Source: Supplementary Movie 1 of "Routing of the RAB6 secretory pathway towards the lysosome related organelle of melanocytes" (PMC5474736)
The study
The authors use cultured pigment cells, including the human melanoma line MNT-1, to examine the small GTPase RAB6, known from Golgi-derived transport carriers, and ask what it does in cells that make melanosomes (pigment-containing, lysosome-related organelles).

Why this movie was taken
It is part of the basic description of where RAB6 is found in living pigment cells. An MNT-1 cell, with no knockdown or drug treatment described, expresses two markers. AA2-YFP (green) is a fluorescent intra-body that recognises endogenous RAB6 in its active, GTP-bound form. mCh-VAMP7 (red) is a SNARE protein used to mark melanosomes. Single merged panel, spinning-disc confocal, one optical plane (0.3 µm), 100-300 ms exposure. There are 20 frames; the printed clock runs from 00:00 to 00:19, read here as min:s, so about 1 s apart. Playback is 7 frames/s. Scale bar 5 µm.

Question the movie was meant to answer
Where is the active RAB6 signal in the living cell, and how is it positioned relative to the VAMP7 signal over time?

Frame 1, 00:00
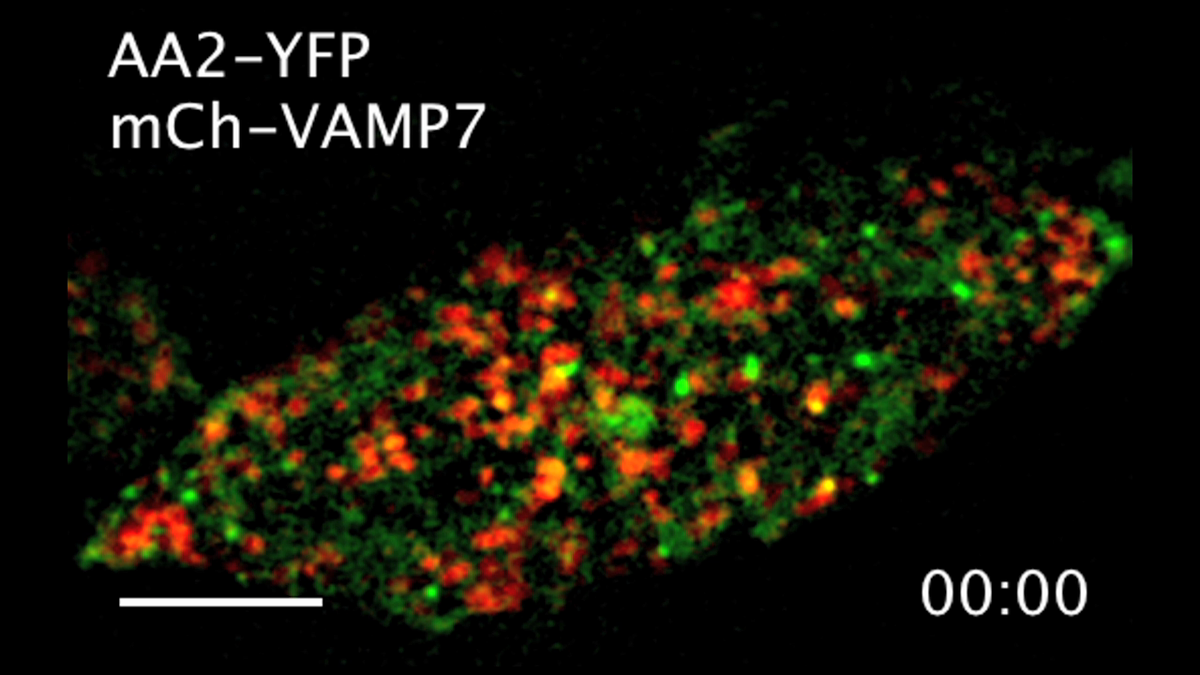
This melanoma cell runs two linked membrane systems: a Golgi that ships newly made proteins, and melanosomes that receive pigment enzymes and other cargo to make melanin. RAB6 works as a switch. Loaded with GTP it sits on Golgi membranes and departing carriers, where in other cells it recruits kinesin and dynein adaptors, myosin II and tethers; after GTP hydrolysis it can be extracted to the cytosol. AA2-YFP binds only the GTP form, so its bright spots report membranes where endogenous RAB6 is active, while the faint haze is probably unbound intrabody. VAMP7, a fusion SNARE, marks melanosomes here, though it also occurs on late endosomes and lysosomes.

At the start, VAMP7 compartments crowd the cytoplasm and cluster at both cell tips. Active RAB6 occupies far fewer sites: small, discrete puncta from the cell centre to the tips, probably Golgi-derived carriers, and a broader central patch that may be a slice of Golgi. Some puncta stand alone, several abut VAMP7 structures, and a few overlap them. Overlap at this resolution could mean RAB6 on the melanosome, a docked carrier or chance crowding. The following seconds can test whether these pairs stay together or part.

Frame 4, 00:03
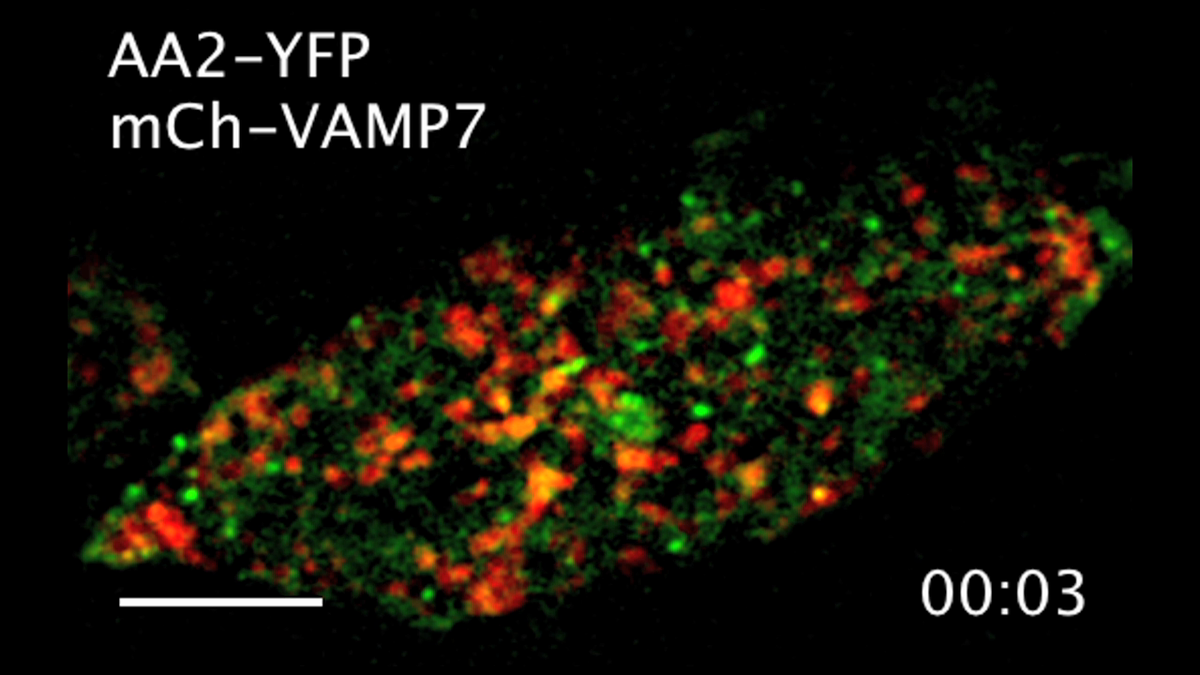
Active RAB6 now divides into two behaviours: carriers that travel on their own and sites that stay with VAMP7 compartments. At 00:01 a bright carrier appears just outside the edge of the Golgi-like patch and by 00:02 is about 0.5 µm farther out, then dims. It was probably released from the Golgi, though it could have risen from another plane. A second carrier beside the patch moves by about 0.5 µm, almost stops, then moves 0.5 µm again, as if engaging and losing motors on cytoskeletal tracks. A third drifts only about 0.4 µm, while several puncta toward the right-hand tip fade, by leaving the plane or losing RAB6-GTP.

Left of the patch, by contrast, a RAB6 spot stays on one edge of a VAMP7 cluster throughout and ends as a short rod. Near the lower right margin, an overlapping pair drifts together by about 0.3 µm. That weakens chance crowding for these pairs, but a docked carrier and a RAB6-positive melanosome domain both still fit. The larger VAMP7 clusters mostly hold position, and the central patch persists, consistent with Golgi.

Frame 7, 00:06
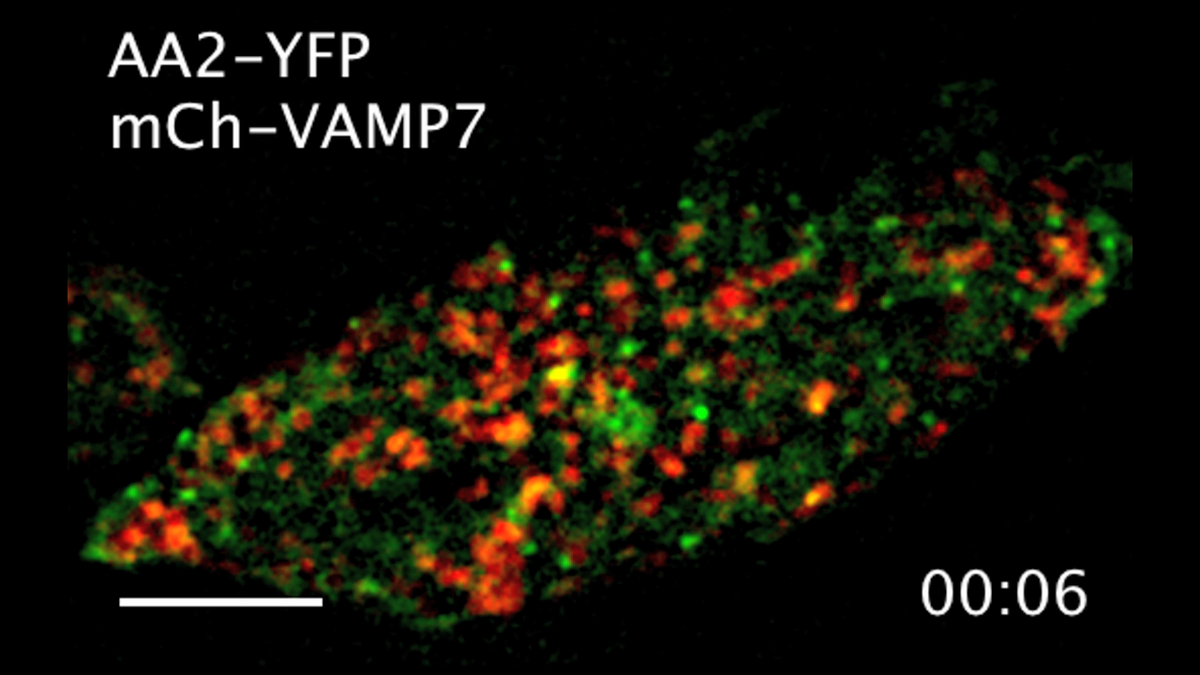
Contacts between active RAB6 and VAMP7 compartments now differ in how long they last. Left of the Golgi-like patch, the rod that lay along one edge of a VAMP7 cluster shortens within about 1 s into a compact spot overlapping the compartment, and it is still there at 00:06. That fits a carrier drawing in closer to a melanosome, perhaps held by a tether. Fusion is not shown, since a RAB6 domain on the melanosome or a shift in depth would look similar.

Farther toward the upper margin, an overlapping pair comes apart: the RAB6 spot stays while its VAMP7 partner moves off or leaves the plane. Overlap alone therefore does not mean delivery.

Above the patch, a RAB6 rod appears at 00:04, pauses to 00:05, and a dimmer spot lies about 1.2 µm away at 00:06. Two carriers had vanished by 00:04, the one last seen near the patch about 1 µm away and another about 2 µm away, so its origin is uncertain. The shorter step would match the mean 0.9 µm/s of RAB6 vesicles in HeLa cells (PMC5665954), so a microtubule run with a pause is likely. The bright punctum beside the patch stays parked, as if tethered or disengaged from motors.

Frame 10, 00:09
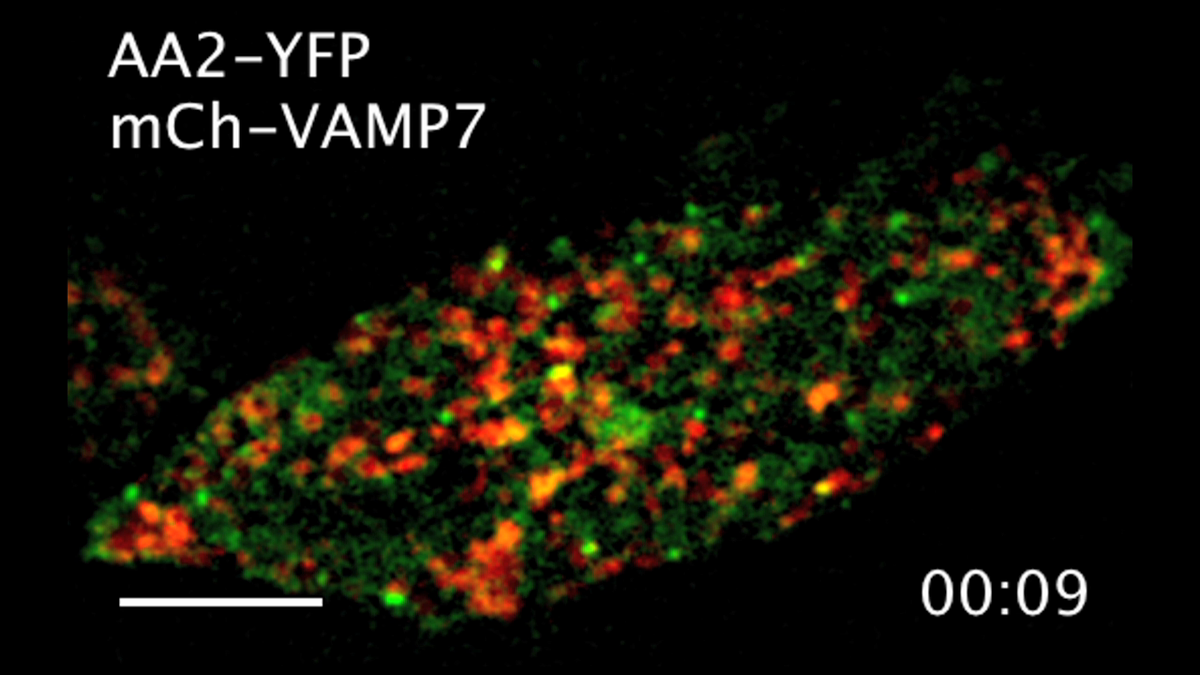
Active RAB6 carriers reach new stopping points while one contact with VAMP7 stays stable. Left of the Golgi-like patch, the compact RAB6 spot remains on its VAMP7 compartment throughout, now for at least 3 s since it drew in. This supports stable attachment or a RAB6-positive melanosome domain over a passing encounter, and still does not show fusion.

Near the lower margin, a bright RAB6 punctum appears between 00:06 and 00:07, then barely moves. A carrier has probably run in along a track or entered the optical plane and become held there. VAMP7 signal strengthens right beside it by 00:09, so a melanosome may have come up against it. In HeLa cells RAB6 carriers also secrete at ELKS-enriched sites of the plasma membrane (PMC6605799), so a cortical tether remains possible.

The parked punctum beside the patch holds its place but dims by 00:09, consistent with loss of RAB6-GTP, fusion or a change in depth. Toward the lower right margin, the RAB6 spot that drifted with VAMP7 in the first seconds stays at one end of an elongated VAMP7 structure, either a membrane domain or an adjoining carrier.

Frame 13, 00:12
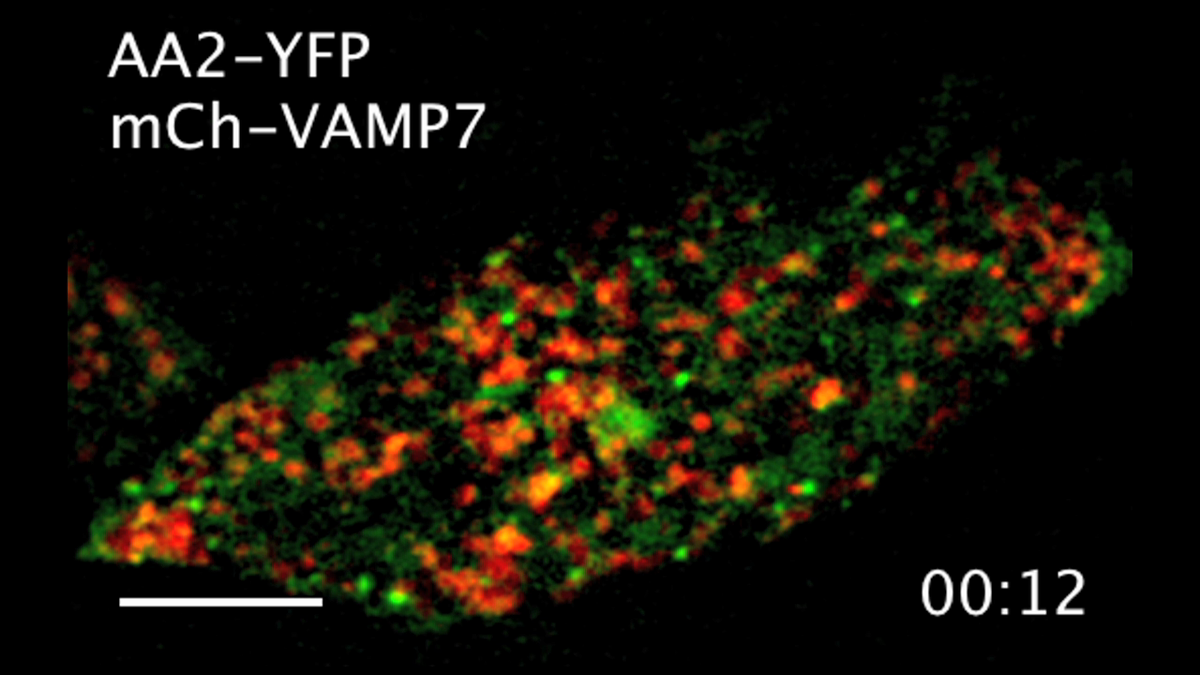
The long-lived contact left of the Golgi-like patch now resolves into two neighbouring compartments. The RAB6 spot hardly moves, but the VAMP7 signal beneath it recedes by roughly 0.4 µm between 00:09 and 00:11, leaving RAB6 at its edge. This weakens my earlier reading of stable attachment and argues against the two membranes having merged. A RAB6 carrier was probably held beside a melanosome, though a tether or thin membrane link could remain unseen.

Near the lower right margin, the mixed spot comes away from the elongated VAMP7 structure between 00:09 and 00:10, still carrying both markers, and is about 1.3 µm from it by 00:12. A doubly marked membrane may have split off, or two touching organelles parted. At 00:12 VAMP7 lies about 0.3 µm ahead of RAB6 in the direction of travel; the markers appear to be recorded a fraction of a second apart, so one moving membrane could look split.

The dimmed punctum beside the patch disappears at 00:11, and a bright one appears about 0.9 µm away at 00:12. This could be the same carrier running after a pause, or a new arrival. The lower-margin RAB6 punctum stays parked against its VAMP7 neighbour, supporting a lasting tether, and the central patch persists.

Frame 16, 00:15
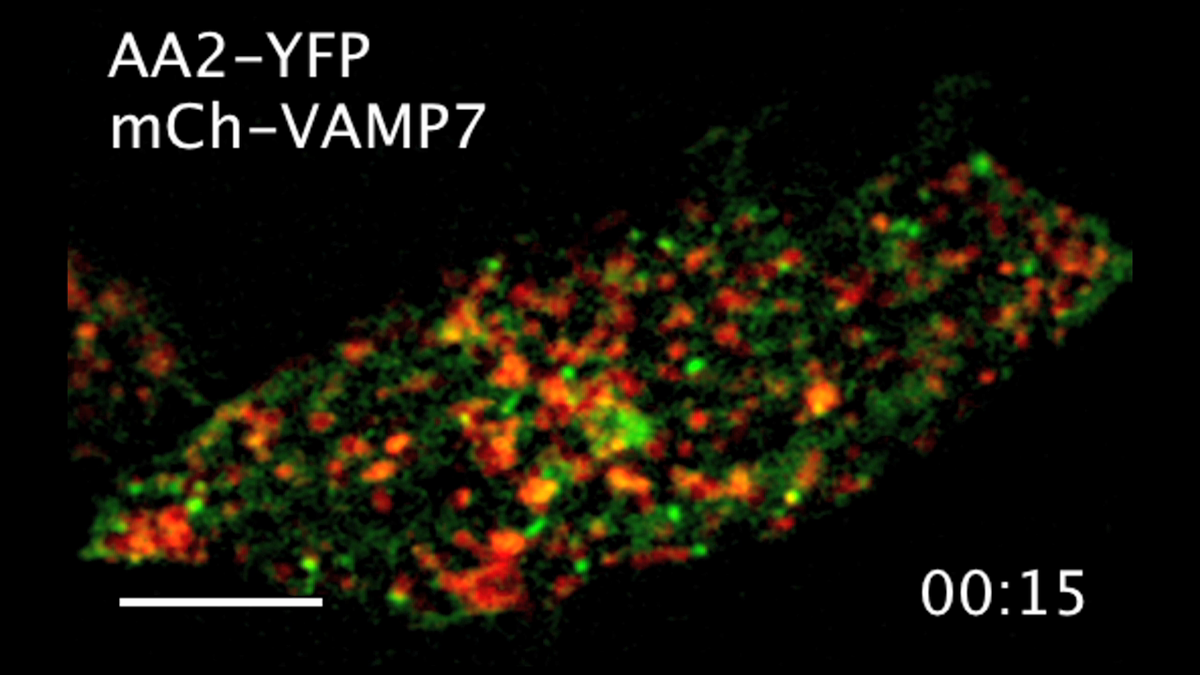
RAB6 and VAMP7 near the lower right margin travel as a pair and look merged once they slow. The pair has moved about 0.5 µm by 00:14, with VAMP7 still slightly ahead at 00:13, and forms one compact mixed spot at 00:14 that is still there at 00:15. Because the gap closes as the motion slows, slightly offset recording of the two markers could explain it without any parting. A doubly marked membrane or a tightly tethered carrier both fit, and fusion is not shown.

RAB6 also takes an elongated form: a spot appears at 00:14 between two VAMP7 clusters below the Golgi-like patch and becomes a short rod by 00:15, its end close to the lower cluster. This is probably a tubular carrier stretched by motors, although it could have tilted into the plane.

Carriers elsewhere keep turning over. One beside an upper VAMP7 cluster vanishes between 00:14 and 00:15, and another appears at the upper right corner, faintly at 00:13 and clearly by 00:14, and stays. The parked lower-margin punctum dims by about a third at 00:13 but does not move or leave its VAMP7 neighbour, so it seems to remain held while losing some RAB6-GTP or shifting in depth. The central patch persists.

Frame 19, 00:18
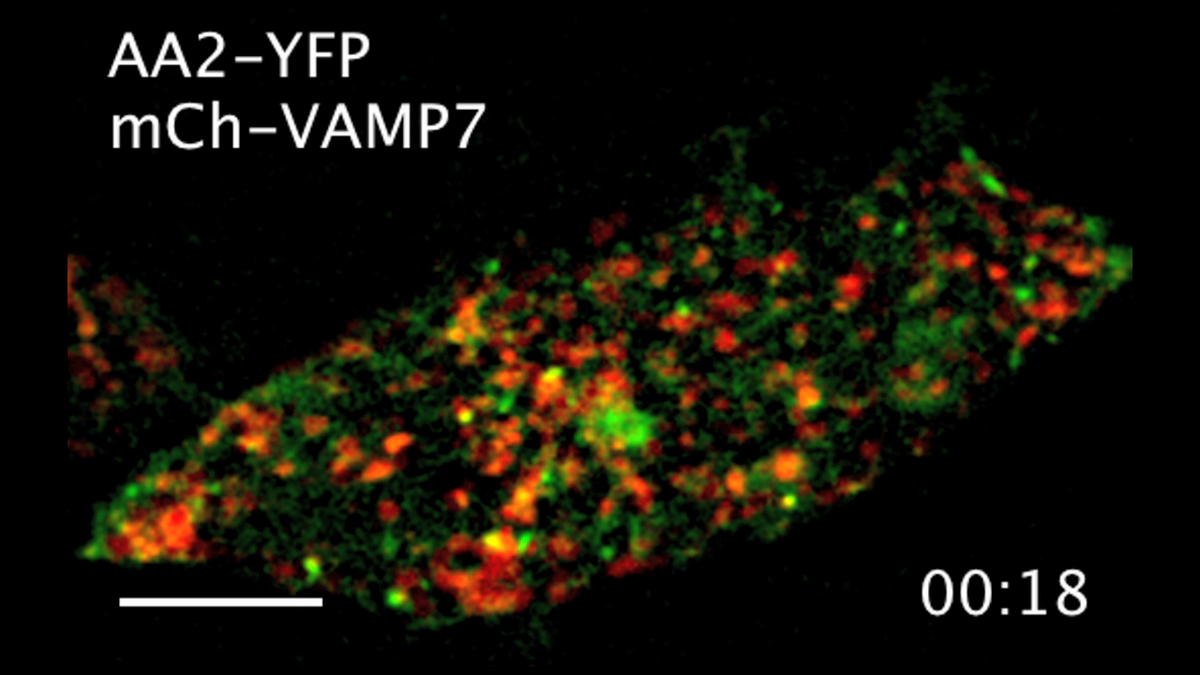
Active RAB6 membranes draw closer to VAMP7 compartments at two places, as carriers approaching melanosomes would. The rod below the Golgi-like patch touches the lower VAMP7 cluster at 00:16. By 00:17 RAB6 sits at two sites on the cluster's upper side, and at 00:18 one overlaps VAMP7 while the other remains a distinct short rod. The rod may have split, or a second carrier arrived. Left of the patch, the RAB6 punctum that VAMP7 left at 00:11 has stayed within about 0.6 µm of its place. At 00:18 it shifts about 0.3 µm and overlaps VAMP7 again. A tether or crowding could keep these two within reach; neither case shows fusion or cargo transfer.

At the upper right corner, the RAB6 spot lengthens along the cell edge to about 0.9 µm by 00:17. At 00:18 a bright rod lies farther along the edge with a faint remnant about 0.9 µm behind. A tubule may have stretched and broken, or two carriers lie in line, so not all RAB6 traffic need be bound for melanosomes.

The mixed lower-right spot persists, now for about 4 s while nearly still, favouring a durable link. The parked lower-margin punctum brightens again by 00:18, so its dimming was temporary. The bright carrier right of the patch shifts slightly, then disappears at 00:18.

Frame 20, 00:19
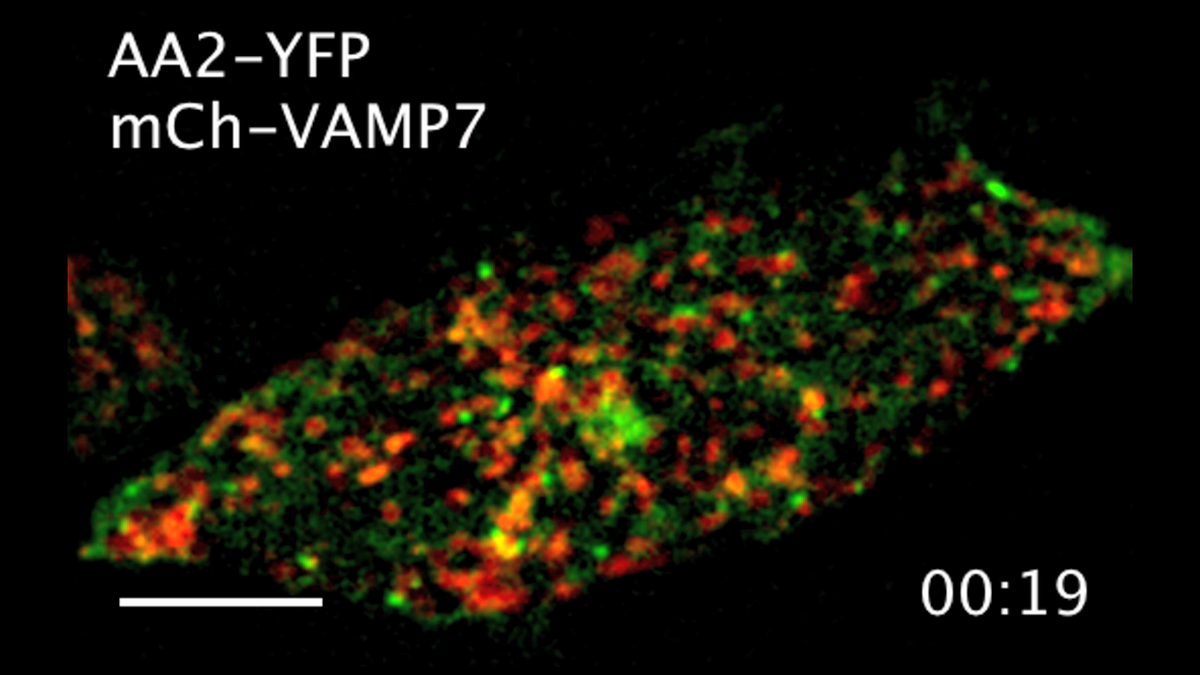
Active RAB6 stays beside VAMP7 compartments at several contacts while the membranes keep shifting. The mixed lower-right spot moves about 0.2 µm and resolves into a RAB6 punctum and a small VAMP7 spot roughly 0.3 µm apart. As at 00:12, the gap opens while the pair moves, so offset recording of the two markers may produce it. A doubly marked membrane and two linked membranes both remain possible.

Below the Golgi-like patch, the separate RAB6 rod now sits against the mixed VAMP7 spot, so RAB6 flanks it on two sides, probably as docked carriers. The punctum left of the patch keeps its place on the VAMP7 edge, and the lower-margin punctum is still parked.

At the upper right corner, the bright RAB6 rod moves about 0.25 µm farther along the cell edge and brightens, while the faint piece behind it fades further. This fits a carrier running beneath the plasma membrane, with its trailing part lost from the plane.

Over the 19 s, active RAB6 marks a persistent Golgi-like patch and mobile carriers, some of which contact probable melanosomes; cargo delivery remains unproven.

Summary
RAB6-GTP marks Golgi membranes and the carriers that leave them, where it recruits motors and tethers in other cells. This MNT-1 cell keeps one broad active-RAB6 patch near its centre from 00:00 to 00:19, probably Golgi, while smaller RAB6 puncta and rods turn over around it. One bright carrier appears at the patch edge at 00:01 and moves about 0.5 µm outward in the next second. Steps of roughly 0.5 to 1 µm with pauses, as expected of motor-driven runs, recur around the patch, though identities between frames are uncertain. Another punctum appears near the lower margin by 00:07 and stays parked to the end beside a VAMP7 compartment, dimming from 00:13 and recovering by 00:18.

VAMP7 compartments are more numerous, and their large clusters, such as the one at the left tip, mostly hold position. RAB6 meets them in several ways. A RAB6 spot left of the patch overlapped a compartment from about 00:05, lay at its edge from 00:11, and overlapped it again at 00:18. A lower-right spot carried both markers throughout, came away from an elongated VAMP7 structure at 00:10 and travelled as a pair. Below the patch, a rod reached a VAMP7 cluster at 00:16. These look like approach and docking, but fusion and cargo delivery were not shown.

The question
The movie answers this partly. It clearly places active RAB6 in a persistent central patch and in scattered puncta and rods reaching the cell edge (all frames). Some of the brightest puncta are free of VAMP7, while others abut or overlap it. Contacts range from brief (00:06) to the whole 19 s. Small gaps in moving pairs (00:12, 00:19) cannot be read as separation, because the two markers appear to be recorded a fraction of a second apart. One mixed compartment right of the patch holds its place in every frame with more RAB6 signal than most equally bright VAMP7 compartments, so RAB6 on some VAMP7 membranes remains possible. About half of the detected RAB6 puncta overlap VAMP7, against a fifth for randomly displaced positions, but modest bleed-through could account for the excess. Without a Golgi marker, a melanosome-specific marker, simultaneous separate channels or depth, the movie cannot establish patch identity, docking or fusion, or whether overlap exceeds chance.

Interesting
First, the RAB6 spot left of the patch stays within about 0.6 µm for 19 s while VAMP7 membrane leaves it at 00:11 and overlaps it again at 00:18. RAB6 was almost still when VAMP7 receded and the gap lasted several seconds, so recording delay does not explain it. A flexible tether could hold a carrier near a melanosome, so that delivery need not follow first contact. Confidence is low to moderate, because crowding could mimic it. Fast volumetric imaging with simultaneous channels and a tagged melanosomal cargo, with and without depletion of candidate tethers such as ELKS, would test it.

Second, VAMP7 compartments border the left side of the Golgi-like patch in all the frames. They may receive cargo over a short distance, or simply gather near the cell centre. The adjacency is fairly certain, its function is not. A Golgi marker, a melanosome marker and correlative electron microscopy would separate these.

Third, active RAB6 appears at the upper right corner by 00:14, lengthens along the edge to about 0.9 µm by 00:17, and a bright rod then moves on along the edge at 00:18 and 00:19. This may be a tubular carrier travelling under the plasma membrane before secretion. Confidence is low. TIRF imaging with a pH-sensitive secretory cargo and a microtubule label would show whether it fuses there.

